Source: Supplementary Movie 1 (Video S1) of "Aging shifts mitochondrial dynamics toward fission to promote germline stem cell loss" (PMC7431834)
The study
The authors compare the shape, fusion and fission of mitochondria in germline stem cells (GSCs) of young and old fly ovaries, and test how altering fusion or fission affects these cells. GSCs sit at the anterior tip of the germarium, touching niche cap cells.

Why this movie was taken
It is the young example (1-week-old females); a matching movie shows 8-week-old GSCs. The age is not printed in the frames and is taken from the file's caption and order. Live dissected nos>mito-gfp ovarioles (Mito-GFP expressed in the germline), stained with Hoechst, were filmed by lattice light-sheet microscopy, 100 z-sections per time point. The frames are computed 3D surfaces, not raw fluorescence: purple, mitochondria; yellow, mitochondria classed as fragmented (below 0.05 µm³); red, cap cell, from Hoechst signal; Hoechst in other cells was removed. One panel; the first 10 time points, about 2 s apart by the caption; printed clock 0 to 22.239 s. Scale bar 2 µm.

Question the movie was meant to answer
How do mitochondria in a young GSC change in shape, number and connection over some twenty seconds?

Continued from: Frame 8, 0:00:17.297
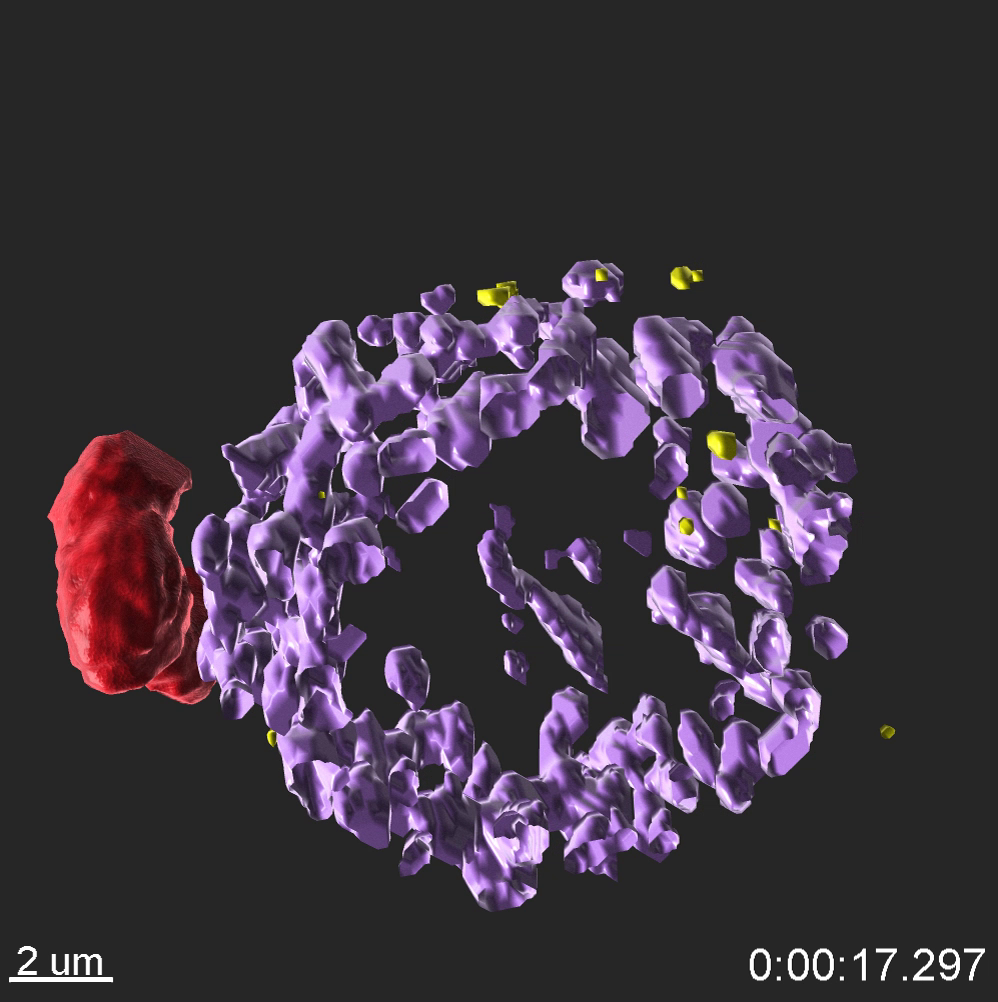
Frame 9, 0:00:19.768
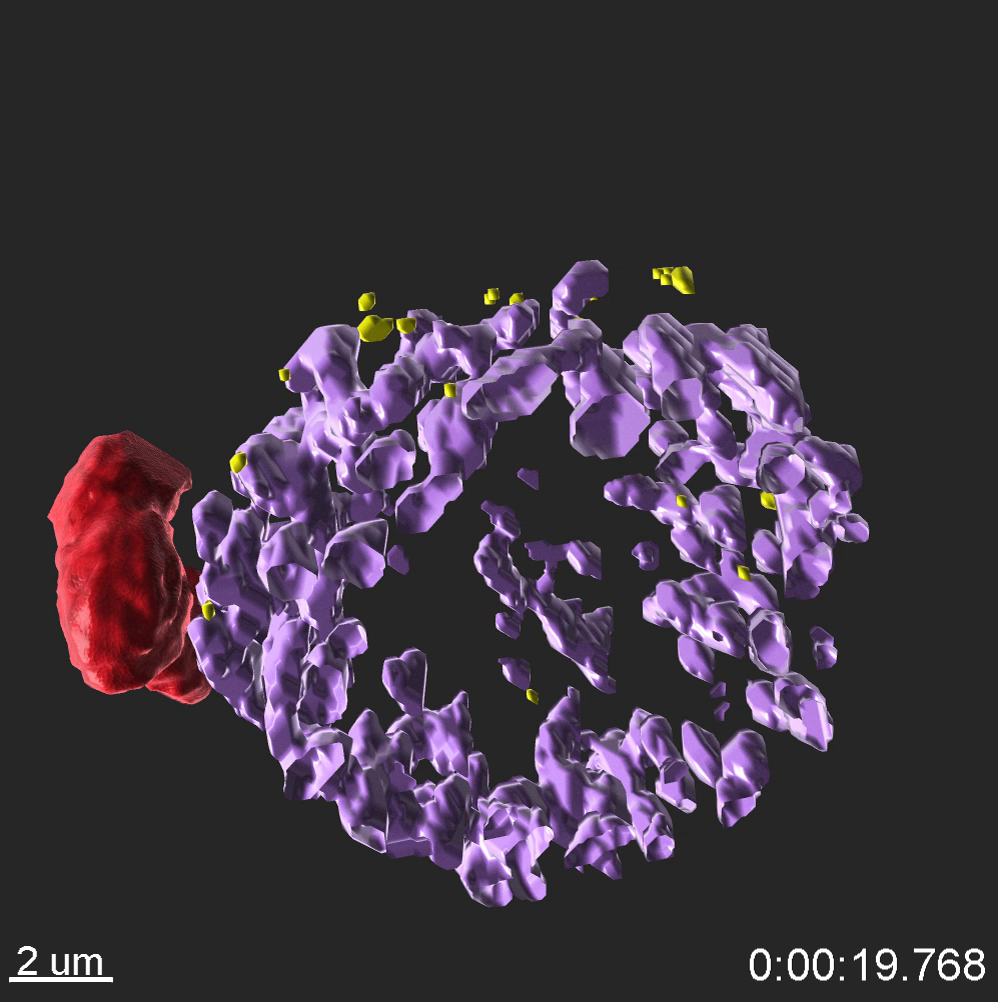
The GSC's mitochondria reconnect around the nuclear region while another recent join comes apart. The curved mitochondrion gains a thin bridge to the pieces on the flank away from the niche. On its opposite flank, where the side branch was lost in the first interval and briefly returned, a small piece narrowly touches it again. Reversible contact, or a thin tubule hovering near the surface threshold, explains that repeated branch better than fission followed by refusion, so its early loss is weaker evidence for Drp1 cutting.

Away from the niche, the long hooked body has split, its distal part now lying apart, so that join was short-lived too. Next to it, separate rods and ovals now form a longer chain, a candidate for docking. The piece left by the first broken bridge shows only as two small specks. On the niche-facing side, the freed rod touches the shell again, as expected if neighbours repeatedly meet.

Roughly 17 pieces count as fragmented, up from about 11, partly because small outer-edge mitochondria now fall below the cutoff. Nothing is detected beyond the shell, where the outlying pieces lay, probably through lost detection or departure from the imaged volume.

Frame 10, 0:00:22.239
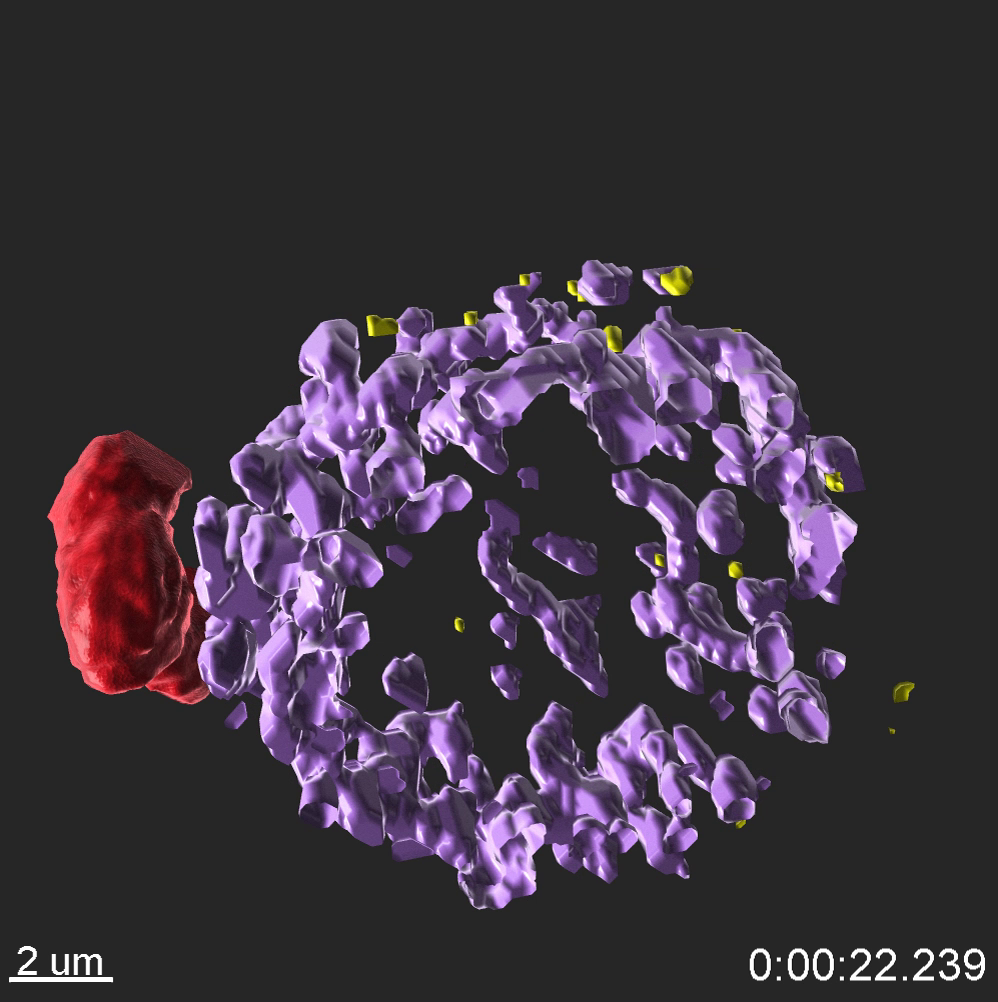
The GSC's mitochondria end the movie still trading connections, with the shell around the nuclear region intact. Away from the niche, the chain of rods and ovals resolves into one long, bent tubule running into the branched mitochondrion below it, while a neighbouring oval stands free. End-to-end fusion by Marf and Opa1 could build this, but with no later frame its persistence cannot be tested.

Over the nuclear region, the curved mitochondrion loses its thin bridge again, and the pieces beside it form one separate rod. This strengthens the case for repeated contact, or a tubule near the surface threshold. Fragments reappear beyond the shell, where the outlying mitochondrion had vanished, favouring lost detection over departure.

About 13 pieces count as fragmented, against roughly 17. Over 22 s the count swings between about 11 and 20 without a clear trend: connections change quickly with no net fragmentation. True fusion would need a test of matrix mixing.

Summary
A germline stem cell held against a niche cap cell keeps its mitochondria in a shell around a presumed nucleus. Marf and Opa1 are known to join mitochondria and Drp1 to divide them, but none of these proteins is labelled here. Over 22 s the shell keeps its layout while local connections change at nearly every 2.5 s step, and most changes reverse. A thin bridge away from the niche has broken by 2.471 s; its remnant is tied back to the branched mitochondrion by a thread at 14.826 s and is separate again afterwards, so even this break may be a thin tubule near the surface threshold. The curved mitochondrion's side branch is lost at 2.471 s, returns at 14.826 s and is lost at 17.297 s. The rod projecting toward the nuclear region is attached at 12.355 s, swaps partners at 14.826 s, is free at 17.297 s and touches the shell again at 19.768 s. A long hooked body formed at 17.297 s splits by 19.768 s, and a long bent tubule appears at 22.239 s. Fragments number roughly 11 to 20, ending near 13 after starting near a dozen, and cover only about 1 to 3% of the rendered mitochondrial area. The steady picture fits joining and separation being near balance.

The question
This movie answers the question partly. In this cell, mitochondria bend, part and reconnect within seconds, while fragment number fluctuates without a trend. The 0:00:00.000 and 0:00:22.239 frames show the preserved network; 2.471 and 14.826 s show the bridge breaking and relinking; 12.355 to 17.297 s shows joining and release. Fusion and fission rates remain unresolved: surfaces can merge neighbours or lose thin necks, small pieces cross the volume cutoff, and the interval is close to the speed of the changes. The fragment count is also soft: several sit in a level row where the imaged volume probably ends, some equally small-looking pieces are not classed as fragments, and pieces beyond the shell may belong to a neighbouring germ cell. Other work describes GSC mitochondria as mostly small and punctate (PMC7876242), so the large bodies may partly be merged neighbours. The matching 8-week movie shows about 28 to 43 separate fragments per frame, some 7 to 12% of the rendered area, around a sparser shell. That agrees with the reported build-up of fragmented mitochondria in aged GSCs (PMC9714352), but one cell per age cannot establish it.

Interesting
1. Recognisable mitochondria, including the curved one and the inner rods by the niche, stay near their places while contacts turn over; one inner oval keeps within about 0.2 µm from 2.471 to 14.826 s. The cytoskeleton or crowding may tether them. Limited movement is fairly sure, tethering a guess. Test: track them after depolymerising microtubules or actin.

2. Many joins last only an interval or so, which could reflect docking without completed fusion or brief kiss-and-run exchange. In HeLa cells and mouse fibroblasts, paired fusion and fission events give short-lived mitochondria (PMC3359327), and a published HeLa example stayed fused for tens of seconds, longer than the joins here. Confidence in the reversals is moderate, in the mechanism low. Test: photoactivate matrix GFP in single mitochondria and follow its spread, with and without Marf knockdown.

3. Mitochondria look most crowded facing the cap cell, with separate rods commoner on the opposite side. The niche, or the fusome that lies next to the cap cells in GSCs (PMC9714352), may polarise mitochondria, perhaps influencing their inheritance at division. Confidence is low, since viewing angle and cropping matter, and the aged cell's largest mass lies away from its cap cells. Test: measure mitochondrial volume by angle in many GSCs, include membrane and fusome markers, weaken E-cadherin adhesion, and follow cells through division.

